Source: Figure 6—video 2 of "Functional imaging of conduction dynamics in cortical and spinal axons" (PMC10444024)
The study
The authors grow rat embryonic cortical or spinal motor neurons directly on a high-density microelectrode array (electrodes 17.5 µm apart), record extracellular action potentials, and develop a way to reconstruct axon shape from the electrical signals alone.

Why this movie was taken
It is part of checking the tracking method, using paths followed by eye in one cultured motor neuron. It is not a microscope image. The single panel is a map of voltage across the electrodes, averaged over many spontaneous action potentials of this neuron. Gray scale is average voltage, -20 µV (black) to 10 µV (white). Coloured marks and lines drawn on top are the authors' tracking; blue to green gives conduction time (0 to about 9000 µs). Frames are 50 µs apart; the printed clock runs from -900 to 10000 µs. Scale bar 200 µm. The caption mentions spontaneous and stimulation-triggered activity; the frames seen are labelled only "spontaneous activity".

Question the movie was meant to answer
Where and when do this neuron's signals appear on the array, and can their paths be followed by eye from frame to frame?

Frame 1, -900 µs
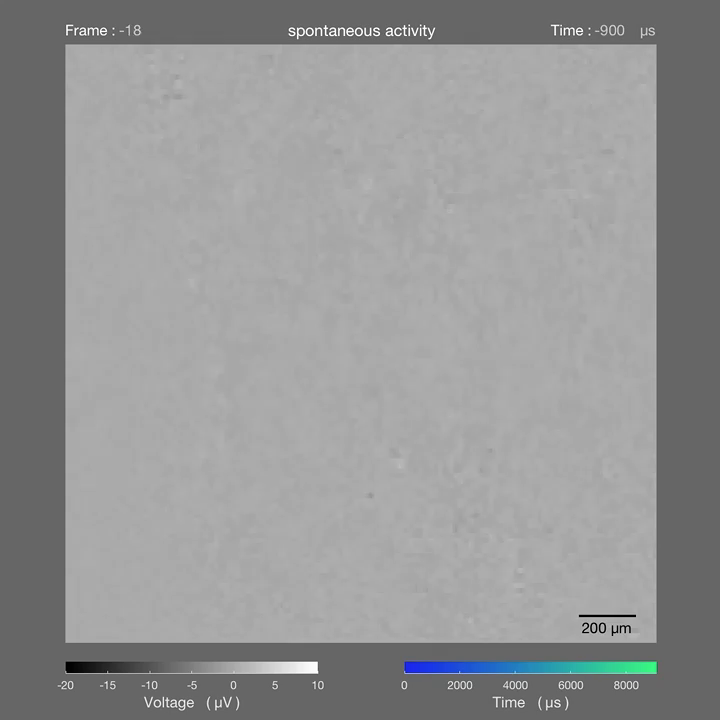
The system is one rat embryonic spinal motor neuron, with at least part of its long axon lying directly on the electrodes; whether its soma and dendrites lie there too is not yet clear. In cultured neurons generally, an action potential starts at the axon initial segment, where sodium channels are densest. Sodium rushing in makes the fluid just outside the membrane negative, while return current leaving neighbouring membrane makes it slightly positive. Each active stretch depolarises the next, so a negative spot should travel along every axonal branch. Without myelin, as is probable here, conduction is typically a fraction of a metre per second, so a spike needs milliseconds to cover millimetres of axon. Axonal signals are only microvolts, and averaging many spontaneous spikes keeps what is time-locked to this neuron while cancelling most of its neighbours' firing. The experiment asks whether those moving sodium currents can be followed by eye to reveal the axon's path.

At -900 µs the neuron appears to be at rest, before its spike: voltage sits near 0 µV across the array, and neither the full map nor the close-up shows a coherent sink or source. The few faint specks are probably residual noise or incompletely averaged activity from other cells. A silent axon is electrically invisible here, so neither the soma nor any branch can yet be located.

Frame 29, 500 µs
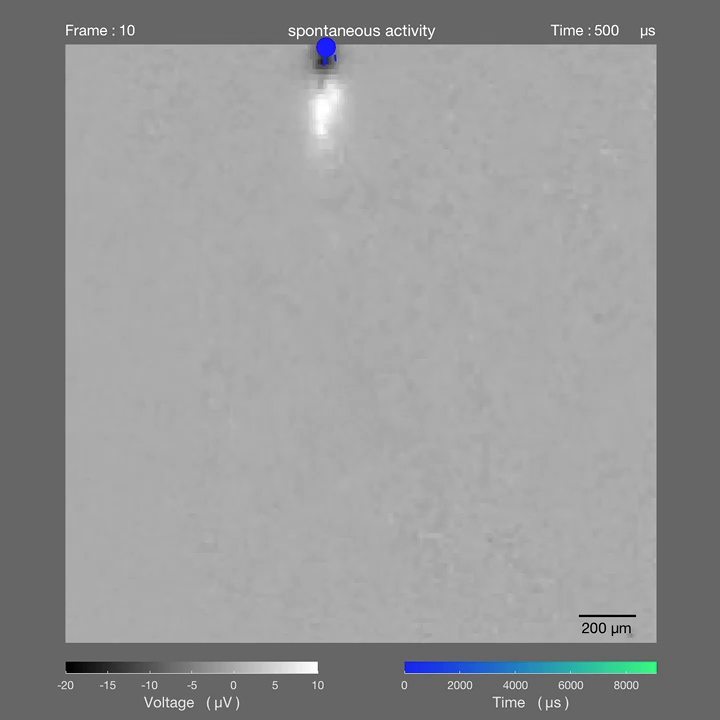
The neuron has fired, and its averaged spike now enters at one edge of the array. Up to -200 µs the membrane stayed electrically quiet; a weak positivity arose there by 50 µs and was strong by 250 µs, when the authors placed their first mark on it. From 450 µs that edge site turned negative, reaching about -14 µV by 500 µs, while the positivity lay roughly 50 to 300 µm further in. Positive then negative at one place is what an approaching spike produces: outward local-circuit current charges the membrane first, then its sodium channels open and draw current in. The positive patch is therefore probably the return current ahead of that sink, depolarising the next stretch toward threshold.

This sink is modest. The axon initial segment usually dominates a neuron's extracellular signal (work cited in PMC6504789), and another motor neuron in this study begins with a larger sink that stays in place, so axon entering from beyond the edge is likelier than the initial segment itself. A soma and initial segment right at the edge, partly unrecorded, remain possible. Three short tracks already leave the sink side by side, so the spike may enter along several closely spaced fibres. No distal branch shows coherent activity yet, and the faint specks seen at rest did not persist, supporting noise.

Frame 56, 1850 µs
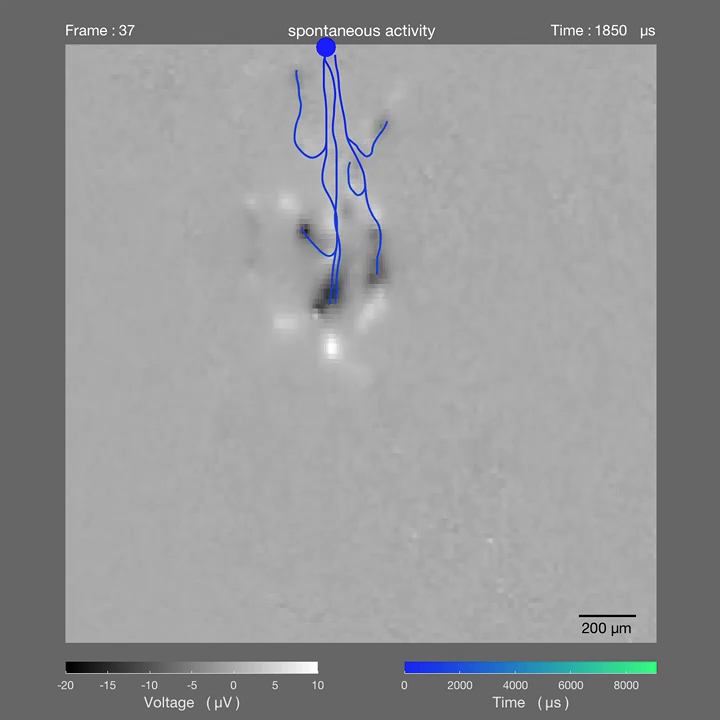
The spike is now conducting along several fibres and side branches at once. The three tracks that left the start run nearly parallel: two share the main sink, while the third, the parallel branch, separates with its own sink and leading positivity from about 950 µs and lags slightly. These could be branches of one axon that run fasciculated; overlapping fields make them hard to separate. From 500 to 1850 µs the main sink advanced about 0.85 mm, roughly 0.6 m/s, plausible for unmyelinated axon. The strongest positivity moved ahead of it throughout, which favours return current in axon about to fire over a fixed soma-dendrite source.

By 1050 to 1100 µs weaker sinks had left on both sides, one from the inner pair and one from the parallel branch. By 1850 µs one had turned back toward the starting edge, another had reached a later side branch led by its own positivity. Weaker signals probably reflect thinner branches carrying less sodium current, or poorer contact with the electrodes. A faint sink beyond the side branch has no track yet.

Membrane behind the fronts returned near baseline, consistent with repolarisation.

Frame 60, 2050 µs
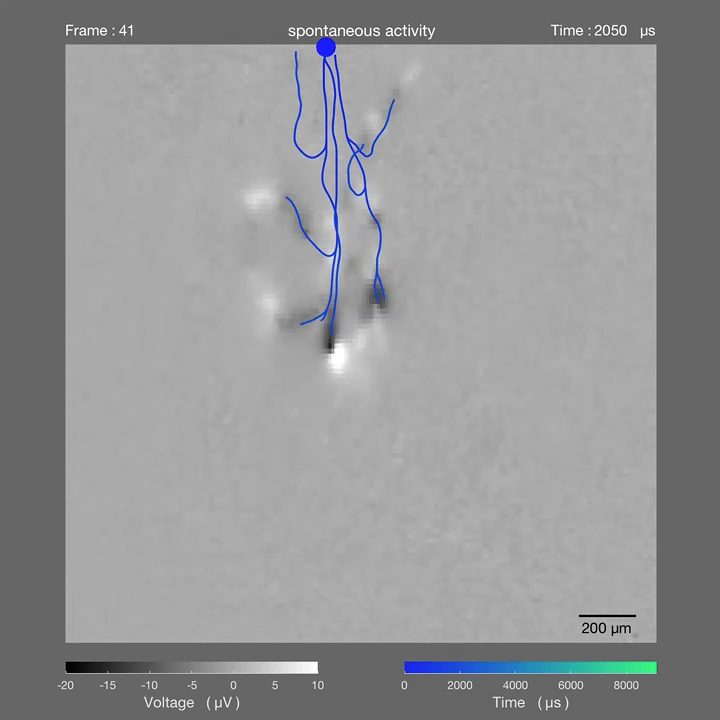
The spike is invading more of the axonal tree as single sinks split. At the main front, one sink divided in two: by 2050 µs a weaker sink headed sideways behind its own positivity, while a compact one continued forward. Two tracks already ran side by side within the undivided sink, so this probably marks where two fasciculated fibres part rather than a branch point. The authors' stimulation movie of the same neuron supports this: a spike evoked far out on the forward fibre ran back past this place to the starting edge without entering the sideways fibre, and only about 1 ms later came back in along the neighbouring fibres. The two fibres therefore join at or beyond the edge. The parallel branch is now tracked as two close paths within one broad sink, so whether that is a true split is less certain.

The main track advanced about 110 µm in 200 µs (roughly 0.6 m/s), similar to before. The positivity ahead moved much less and strengthened as the sink closed on it. It is probably return current from a stretch with good electrode contact or large membrane area.

On the earlier side branch, a sink stayed put and faded while the track moved on into weaker signal, perhaps a hotspot of sodium channels or electrode coupling. The looping branch now crosses its neighbour, with positivity ahead. The untracked faint sink is fading.

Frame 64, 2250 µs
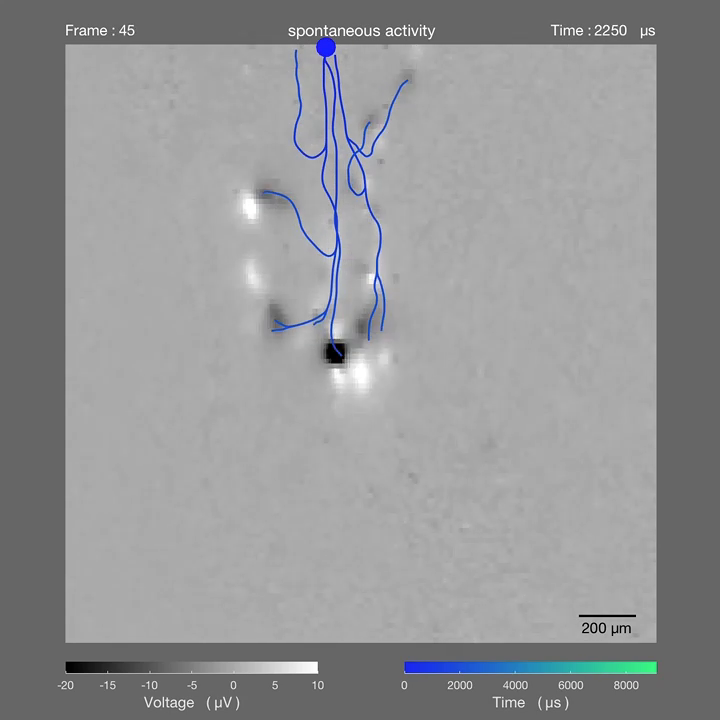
The spike now drives a strong inward current at the main front: the site that was brightly positive at 2050 µs became a sink beyond the -20 µV limit. This supports the return-current reading. From about 2150 µs the sink mostly grew in place, and its track advanced only about 80 µm over the interval (roughly 0.4 m/s). The spike may be slowing as it charges extra membrane at a branch point, although strong electrode contact could also fix the signal there. The positivity ahead has separated into two patches, suggesting two paths about to fire, one perhaps belonging to the parallel branch.

That branch's two tracks now diverge, supporting a real split. Small positivities behind it and the main sink probably reflect outward repolarising current.

Conduction continues in the side branches. The earlier one has regained a clear sink, so its fading was not failure. The later one turns toward its positivity, and its track forks. The looping branch's former positive site has become a weak sink.

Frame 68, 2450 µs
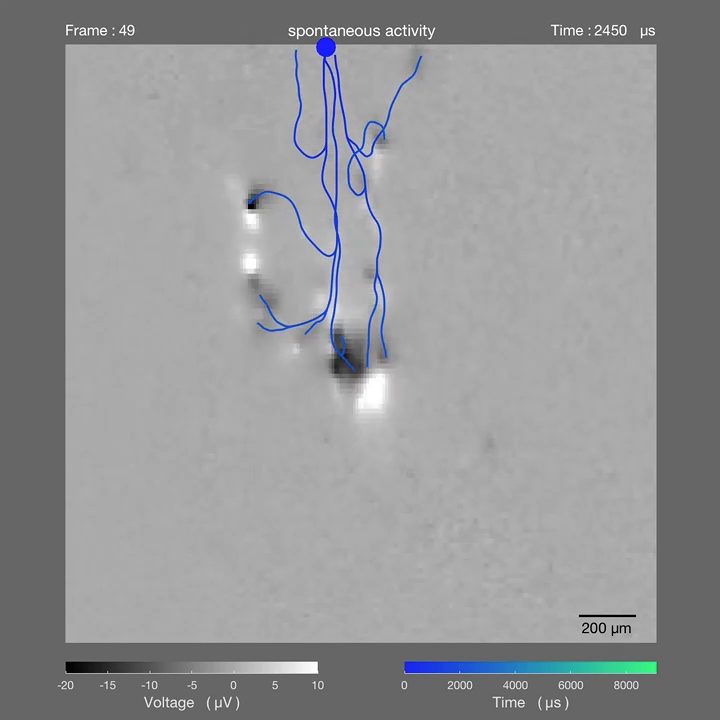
The spike is leaving the strong site at the main front, and its currents spread in two directions. Its sink has weakened from beyond -20 µV and broadened, as sodium current subsides and neighbouring membrane fires. One track advances about 70 µm (0.35 m/s), while a new one turns back into tissue that was positive at 2250 µs and is now negative. A branch point is likely. Ahead, the nearer positive patch shrinks and its near edge turns negative as the sink spreads into it, while the other strengthens, so both stretches seem to be charged in turn.

I also called the small positivities behind the fronts repolarisation; the one beside the parallel branch has since become a weak sink, so it more likely preceded a spike in an untracked branch.

The two side branches now send fronts toward each other, their positive patches closing from about 250 to 150 µm. In separate branches these spikes should pass; within one continuous axon they would annihilate. The looping branch has rounded its turn, with positivity ahead, and another branch nears the array's edge.

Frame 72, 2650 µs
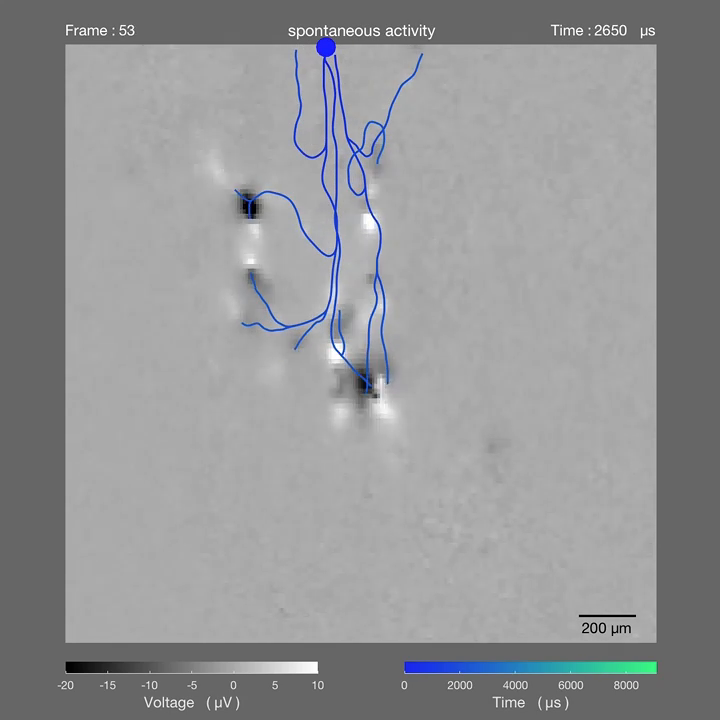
The main spike has moved into the strong positive site ahead, replacing most of it with a sink; its track advances about 80 µm (0.4 m/s). The parallel branch's inner track now reaches the same sink, so the axons probably cross or run together there and I cannot apportion the current. Two positive patches lie beyond, consistent with two diverging stretches yet to fire. Behind, membrane that was negative at 2450 µs is now positive, fitting outward repolarising current, perhaps with return current from the backward branch's sink.

The earlier side branch's sink has deepened while staying almost fixed. Its track now forks, one arm following an outward positivity and the other facing the later branch. This suggests a branch point. The positive patches between the opposing fronts have narrowed to about 100 µm and weakened, but the sinks have not met.

The looping branch conducts forward toward a newly brightened positivity, although an untracked branch could also explain that patch. Another branch's signal has faded at the array's edge, so its spike has probably left the recorded area.

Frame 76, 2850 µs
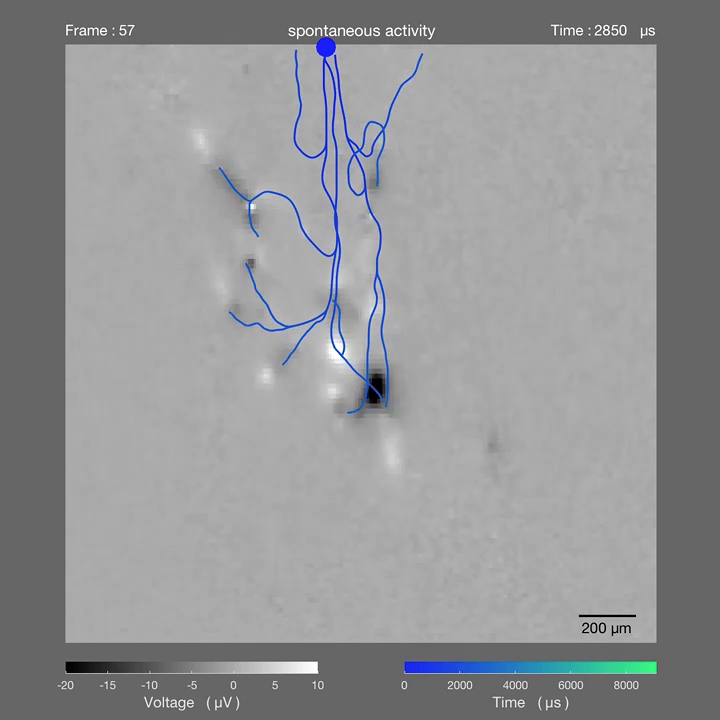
The spike fires the membrane ahead of the main front and separates into diverging axons. The adjoining positive site has become a compact sink beyond -20 µV, which then changed mostly in strength while positivity reappeared further ahead. The parallel branch's inner track turns toward the other positive patch, with a weak sink there, supporting the divergence I proposed. The backward branch advances only about 40 µm (0.2 m/s), perhaps because it is thin.

On the earlier side branch, the strong fixed sink collapsed to slight positivity as weaker sinks entered both arms. This strengthens the case for a branch point, with outward repolarising current following sodium entry. The opposing sinks now lie about 150 µm apart. The positivity between them has nearly vanished, as expected if that membrane nears firing, but they have not met.

The looping branch advances about 80 µm, while the positivity beyond it fades without a clear sink, so its link to this branch remains uncertain. A faint sink about 0.4 mm beyond the main front stays in one place and has deepened slowly to about -4 µV. Averaging keeps what is time-locked to this neuron, so it more likely belongs to an untracked part of this cell, or is a processing undershoot at a strongly coupled site, than to an unrelated cell.

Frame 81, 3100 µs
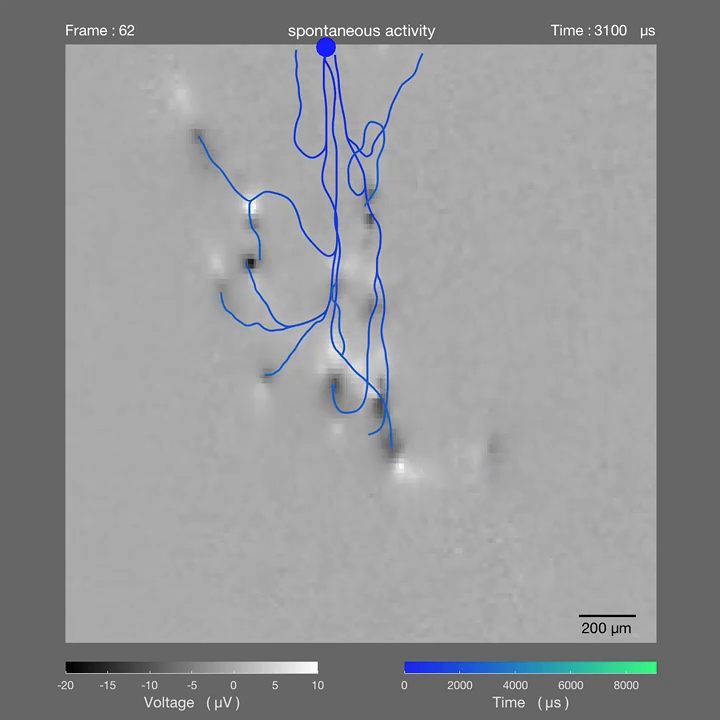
The spike is leaving the strong site at the main front: the sink there stayed beyond about -15 µV until 3000 µs, then shrank to around -3 µV by 3100 µs with slight positivity at its margin, consistent with sodium current ending and outward repolarising current beginning. The leading axon meanwhile fired the positive stretch ahead, its track advancing about 150 µm (0.6 m/s). The parallel branch's inner axon turned back and fired its positive patch, confirming the divergence, while its outer track curves away separately.

The earlier side branch's outward arm and a smaller neighbouring branch also fired their positive patches, each with new positivity ahead. Of the facing arms, one track has reached the other's deepening, nearly stationary sink. The main sinks remain about 130 to 150 µm apart with only faint signal between, so neither collision nor passing is resolved.

A sink now occupies membrane just beyond the looping branch, so I was too quick to say that positivity faded without firing; the track still lags, and an overlapping axon remains possible. Another weak sink along the parallel branch's earlier course suggests a delayed, untracked fibre there.

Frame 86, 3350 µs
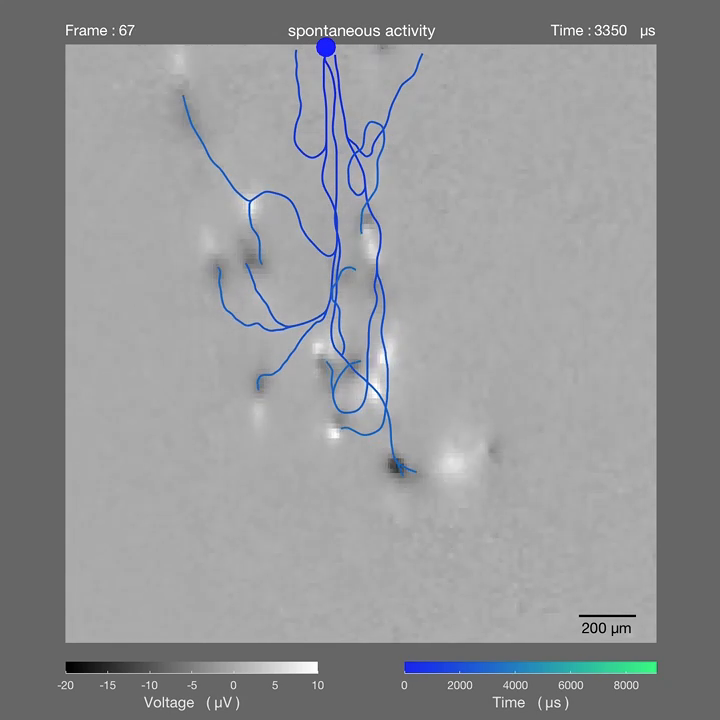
The spike moves into the positive stretch ahead of the main front and may be dividing again. That site was a strong sink by 3200 µs and then stayed in place, while positivity about 200 µm ahead strengthened, as if a further stretch were being charged toward threshold. The leading track advances about 130 µm (0.5 m/s) and just begins to fork.

The inner axon of the parallel branch divides more clearly: its sink splits into two weaker ones with diverging tracks, while its outer partner approaches a brightening positivity. The looping branch's track now passes the sink beyond it, with positivity ahead, strengthening their link.

Of the facing arms, the strong sink weakens from about -18 to -7 µV while broadening several-fold toward the other arm, whose own weak sink disappears. The two currents have therefore met or overlapped at this place. Two branches ending side by side would explain it, as would annihilation in a continuous axon; weak spikes passing along neighbouring fibres remain possible. The later branch's other arm fires its positive site, and the outward arm runs on toward the array's edge at about 0.6 m/s.

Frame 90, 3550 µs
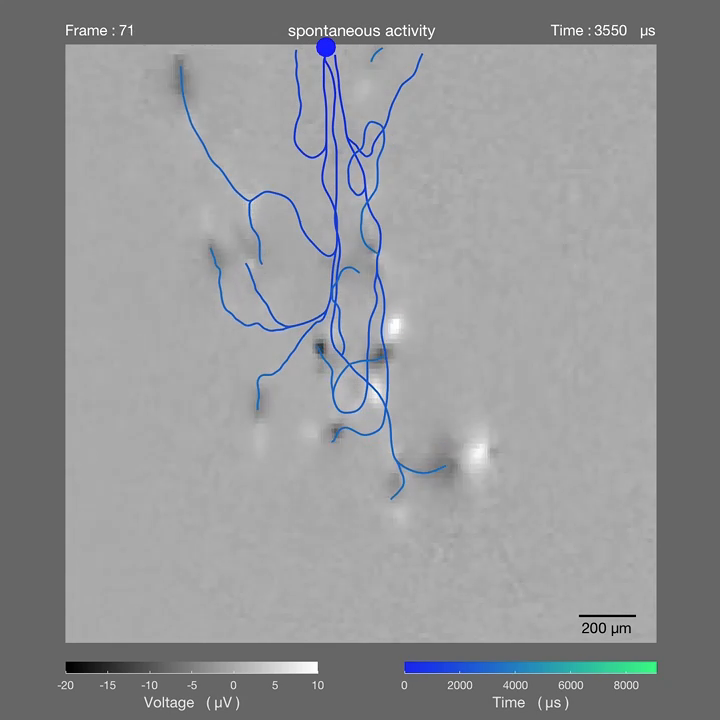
The spike divides at the main front into two axons. The strong sink there has collapsed, and a broad sink advances about 110 µm (0.55 m/s) along one arm while positivity shifts ahead of it. The other arm carries a weaker sink, also led by positivity. This supports the branch point I suspected.

Both daughters of the parallel branch's inner axon keep conducting: one fired its positive site, and the other drives positivity that has sharpened into a compact spot. A second positive patch nearby persists without firing, so its source is unclear. The outer partner also fired its positive site.

A short track now enters from the array's edge behind new, faint positivity. It may be the branch that left nearby, returning after a detour off the array.

The looping branch fires only weakly as it nears a neighbouring axon. Of the facing arms, a weak sink of about -3 µV remains, and its centre has shifted about 50 µm from the former strong site toward the other arm. This hints that one thin fibre still conducts past the meeting place, though uneven fading of two overlapping sinks could look the same. The outward arm's sink reaches the array's edge.

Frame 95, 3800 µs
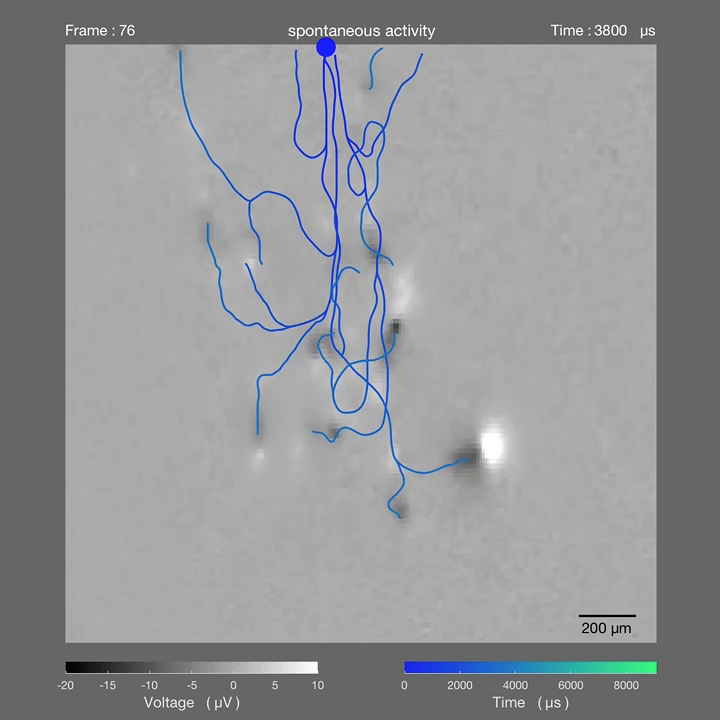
The spike is slowing as it charges the next stretch at the main front. The leading sink advances only about 80 to 90 µm (0.35 m/s), while the positivity ahead grows and strengthens without yet firing. Probably more membrane, such as a branch point, must be charged there, although close electrode contact could exaggerate the signal. The other daughter fires its positive site, but no positivity is now clear beyond it.

One daughter of the parallel branch's inner axon stalls, then abruptly fires its compact positive spot around 3750 to 3800 µs, with elongated positivity ahead. The looping branch, having crossed its neighbour, faces that same patch, so both may contribute return current. The inner axon's other daughter weakens. The nearby positivity fades without firing, so it was probably outward current behind the spike.

The edge-entering track gains a weak sink and advances about 100 µm, supporting a returning axon. The outward arm's spike leaves the array. Between the facing arms, the weak untracked sink (about -2 µV) now sits about 90 µm beyond the former strong site, with slight positivity left behind it. That is the order expected of a slow spike (roughly 0.15 m/s) in a thin fibre, so passing is more plausible than before, but the signal is near the limit of detection.

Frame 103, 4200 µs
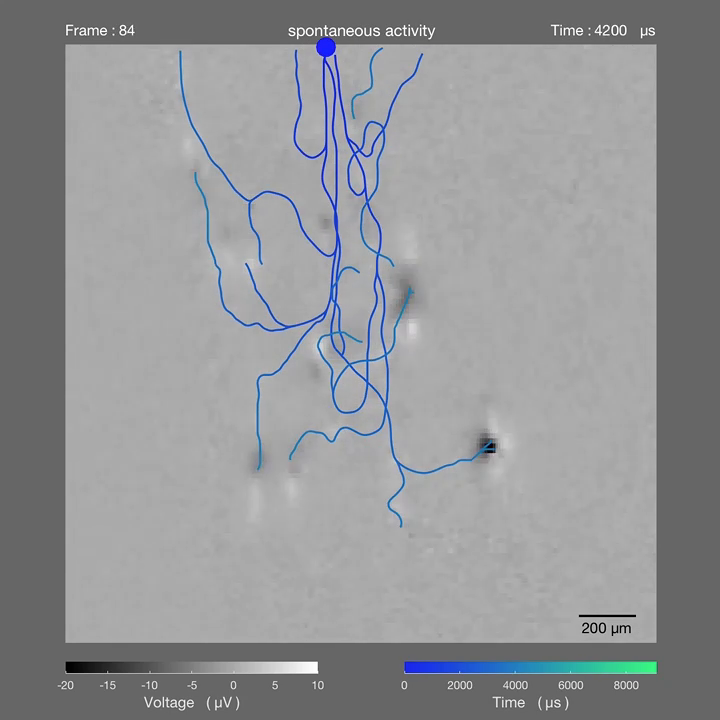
The spike finally fires the strong positive stretch at the main front. That stretch stayed positive until about 4050 µs, then turned negative by 4150 µs and reached about -20 µV by 4200 µs, while the track covered only about 100 µm (0.25 m/s). A delay followed by an abrupt inward current fits sodium channels reaching threshold after heavy membrane charging. Weak surrounding positivity does not yet show a clear next path. The other daughter's sink fades with nothing ahead, so it may end there.

The compact sink on the parallel branch's inner axon peaks near 3950 µs, then gives way to positivity as the neighbouring stretch fires, showing sodium entry followed by repolarising current. The looping branch's track stalls, so that patch probably belonged mainly to the inner axon. Its sister's sink also turns positive, while its track enters almost undetectable signal.

The outer partner and a neighbouring branch each drive positivity further outward. The later branch's other arm advances fastest (about 0.45 m/s). A weak sink beside the early main path probably marks an untracked fibre.

